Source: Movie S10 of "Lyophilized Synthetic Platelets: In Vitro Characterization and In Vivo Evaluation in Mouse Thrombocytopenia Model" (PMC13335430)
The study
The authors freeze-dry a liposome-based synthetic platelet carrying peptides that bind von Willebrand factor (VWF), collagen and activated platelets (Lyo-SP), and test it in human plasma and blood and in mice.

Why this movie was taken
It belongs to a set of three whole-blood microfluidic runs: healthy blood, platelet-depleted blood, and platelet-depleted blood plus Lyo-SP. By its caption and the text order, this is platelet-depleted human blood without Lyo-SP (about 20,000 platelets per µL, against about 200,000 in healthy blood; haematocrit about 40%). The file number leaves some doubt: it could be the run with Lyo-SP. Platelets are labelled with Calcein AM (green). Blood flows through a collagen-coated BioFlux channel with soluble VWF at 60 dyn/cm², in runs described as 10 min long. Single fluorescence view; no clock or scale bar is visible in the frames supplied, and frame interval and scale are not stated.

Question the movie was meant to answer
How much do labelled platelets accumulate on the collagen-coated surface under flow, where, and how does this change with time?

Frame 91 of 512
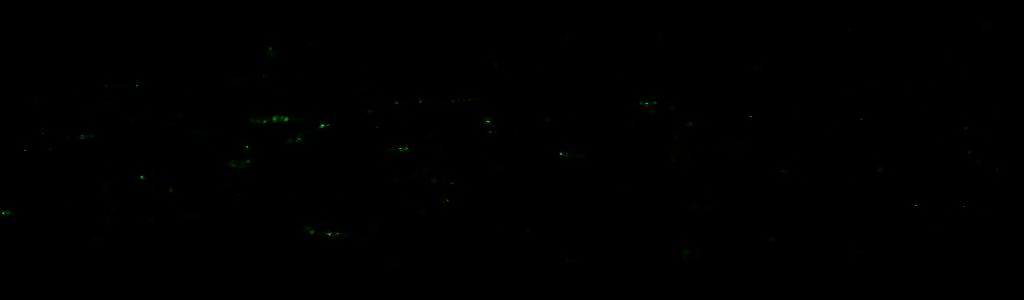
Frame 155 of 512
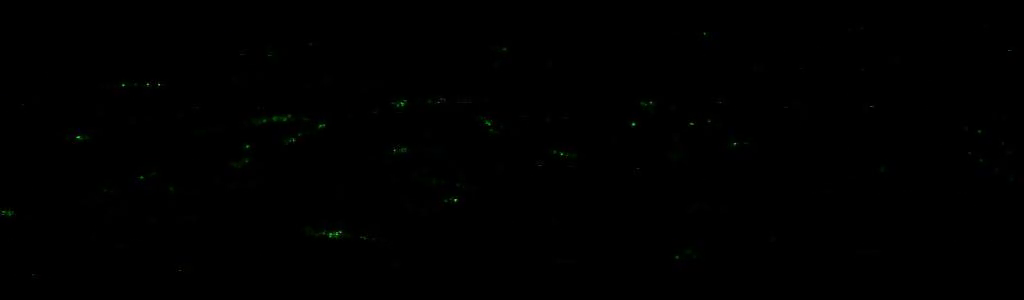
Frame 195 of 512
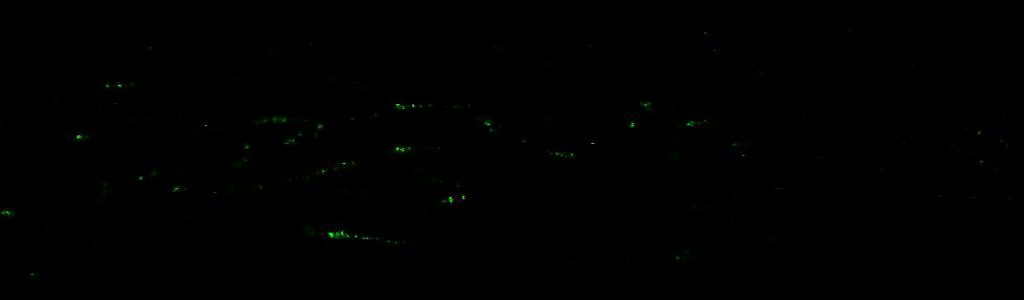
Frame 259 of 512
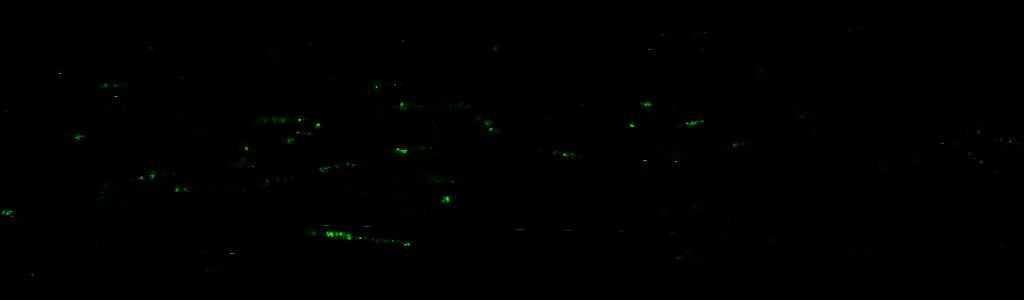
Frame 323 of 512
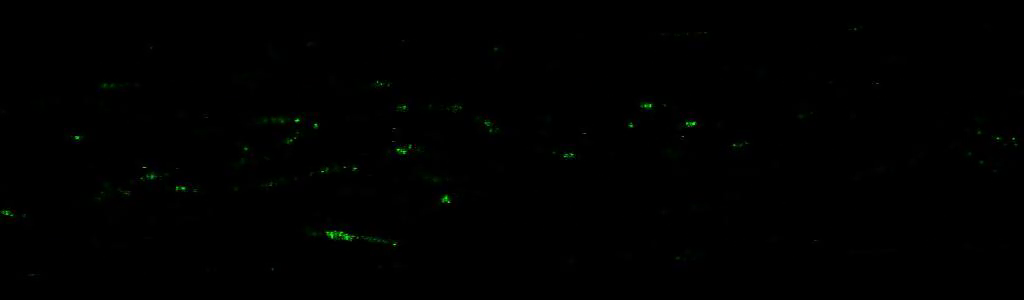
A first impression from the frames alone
A long oblique line of platelets appears within one frame step. Frames: the path is bare at frame 172. At 173 beads already lie along much of its later length, and the held platelet at its upstream end gives way to a pair a little downstream. Later frames fill the gaps. The line is oblique to flow, so capture in the wake of a held platelet does not predict it. Inference: a flexible strand (VWF bundle, collagen fibre or platelet string) was tethered upstream, waved above the focal plane with platelets already on it, then settled on the wall. This would be a way of seeding many platelets at once when supply is scarce.

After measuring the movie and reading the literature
A beaded thread of platelets appears at once
Once in one movie of platelet-poor blood flowing over collagen, a row of platelets appeared along a previously bare slanting path within one frame step, a stuck platelet at its upstream end shifted downstream in the same step, and the row then crept downstream, as if one thread carrying platelets had landed or come into view.

What is untested comes first. Only platelets are labelled, so the strand itself, its material and its landing are inferred. This is one event in one movie.

The observation holds. In frames 160-172 a slanting path about 200 pixels long is bare except for one held platelet at its upstream end. In frame 173 seven peaks lie along it, from x = 174 to 341. The occupied fraction rises from 0.02 to 0.13 in that frame and to 0.25 by 176, while parallel bands stay almost empty. The same step on 500 shifted copies peaked at 0.095, on a copy overlapping the strand, against 0.152 on the path.

Two features favour a single mechanical object. The held platelet, steady near x = 170.8 in frames 170-172, is at 175 in frame 173, while five other deposits move less than 0.2 pixel along the flow. The beads then creep downstream and slow. Flowing platelets travel at +1.2 degrees and the strand lies at about -7, so wake capture does not predict it.

Several measurements pull the other way. Frame 173 has 12 new lasting objects, twice the 95th percentile, and 9 of them are off the path. The frame-pair correlation, 0.907, is normal but low, at the 11.5th percentile, and two neighbours moved in y by -0.67 and +0.32 pixel. The held platelet had flickered 3 pixels once, at frame 168. A collinearity scan was not significant. A short recording gap is therefore unlikely, about 10%, but not excluded. The continuity test can fail: it flags frame 72 at 0.602, so the arc seen there is not counted as a repeat.

No repeat was confirmed in five other movies, but only three were scanned, one M8 candidate was not inspected, and the scan is weak. Waving was not seen in seven brightened frames. Movie M2 shows long collagen fibres, some oblique, in a similar channel, so collagen is as open as VWF or a platelet string.

The end of this movie resembles the TC-WB panel of Fig. 5A, supporting its identity as the run without Lyo-SP. The passages and legends read do not mention the event. Platelet-decorated strings that form within seconds are known (PMC7488753), as are strands that embolise intact (PMC4522708). What is left is one apparent one-step arrival on collagen. Labelled VWF and collagen at a higher frame rate would decide it.

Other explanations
1. A pre-existing, fixed collagen or VWF fibre catching separate platelets within one frame interval: about 20%. For: the interval may be about 1.2 s (10 min over 512 frames, inference); evenly spaced dashes suggest one frame may hold several images of a moving cell, so order within it is unresolved; more beads come later. Against: the upstream platelet's shift, the shared creep, and only 2.1 new lasting objects per frame over the whole field on average.
2. A short gap, or a focus or stage change, at 173: about 10%. For: 12 new objects, 9 off the path; correlation at the 11.5th percentile; two neighbours moved in y. Against: field shift 0.08 px, five neighbours steady in x, correlation 0.907 within the usual range; the same test flags frame 72 at 0.602. A brief gap without a shift is not excluded.
3. Wake capture behind a held platelet: about 3%. Against: simultaneity and an angle of about 8 degrees to flow.
4. Compression artefact: about 2%. The line persists for hundreds of frames, and the frame-difference peaks at 250 and 500-501 that suggest keyframes are not at 173.
Not separable here: a new strand arriving, or a slack fibre already anchored there snapping straight or into focus.

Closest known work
PMC7488753 (passages opened), the nearest: on VWF-coated channels with soluble VWF, rolling platelets turn within seconds into platelet-decorated strings that stretch in flow and detach. Same: beaded strings form fast and stretch. Differs: shear ramped to 4000 per s, VWF-coated surface.
PMC4522708 (passages opened): endothelial VWF fibres bind platelets; with GPIb blocked, strands appear to detach, embolise intact and be trapped at bifurcations. Same: a whole strand can travel and be caught. Differs: endothelial VWF in microvessels, platelet binding blocked.
PMC12687593 (not opened; abstract opening): simulated VWF-platelet aggregates form near the wall and lift off.
PMC12960359 (searched for string terms, no match).
Colace and Diamond 2013: seen only as a reference in PMC7488753; not read.
Left as new: one apparent one-step appearance of a beaded strand, oblique to flow, on collagen in platelet-depleted whole blood.

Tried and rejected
The arc at frame 72 first looked like a second event. It coincides with the lowest correlation of frames from 60 on (0.602), a field shift of about 0.4 px in x and 0.5 in y, and 12 new objects off the arc: not counted. The collinear-object scan did not separate event 173 from shuffled data, and its top hit was the discontinuity at frames 71-73: not used as support. A first scan returned no output. M2 overlays gave no fibre landing. A later change along the same path near frames 390-391 (4 collinear objects, within shuffled range) was not followed up. No micrometre scale or absolute time was derived.

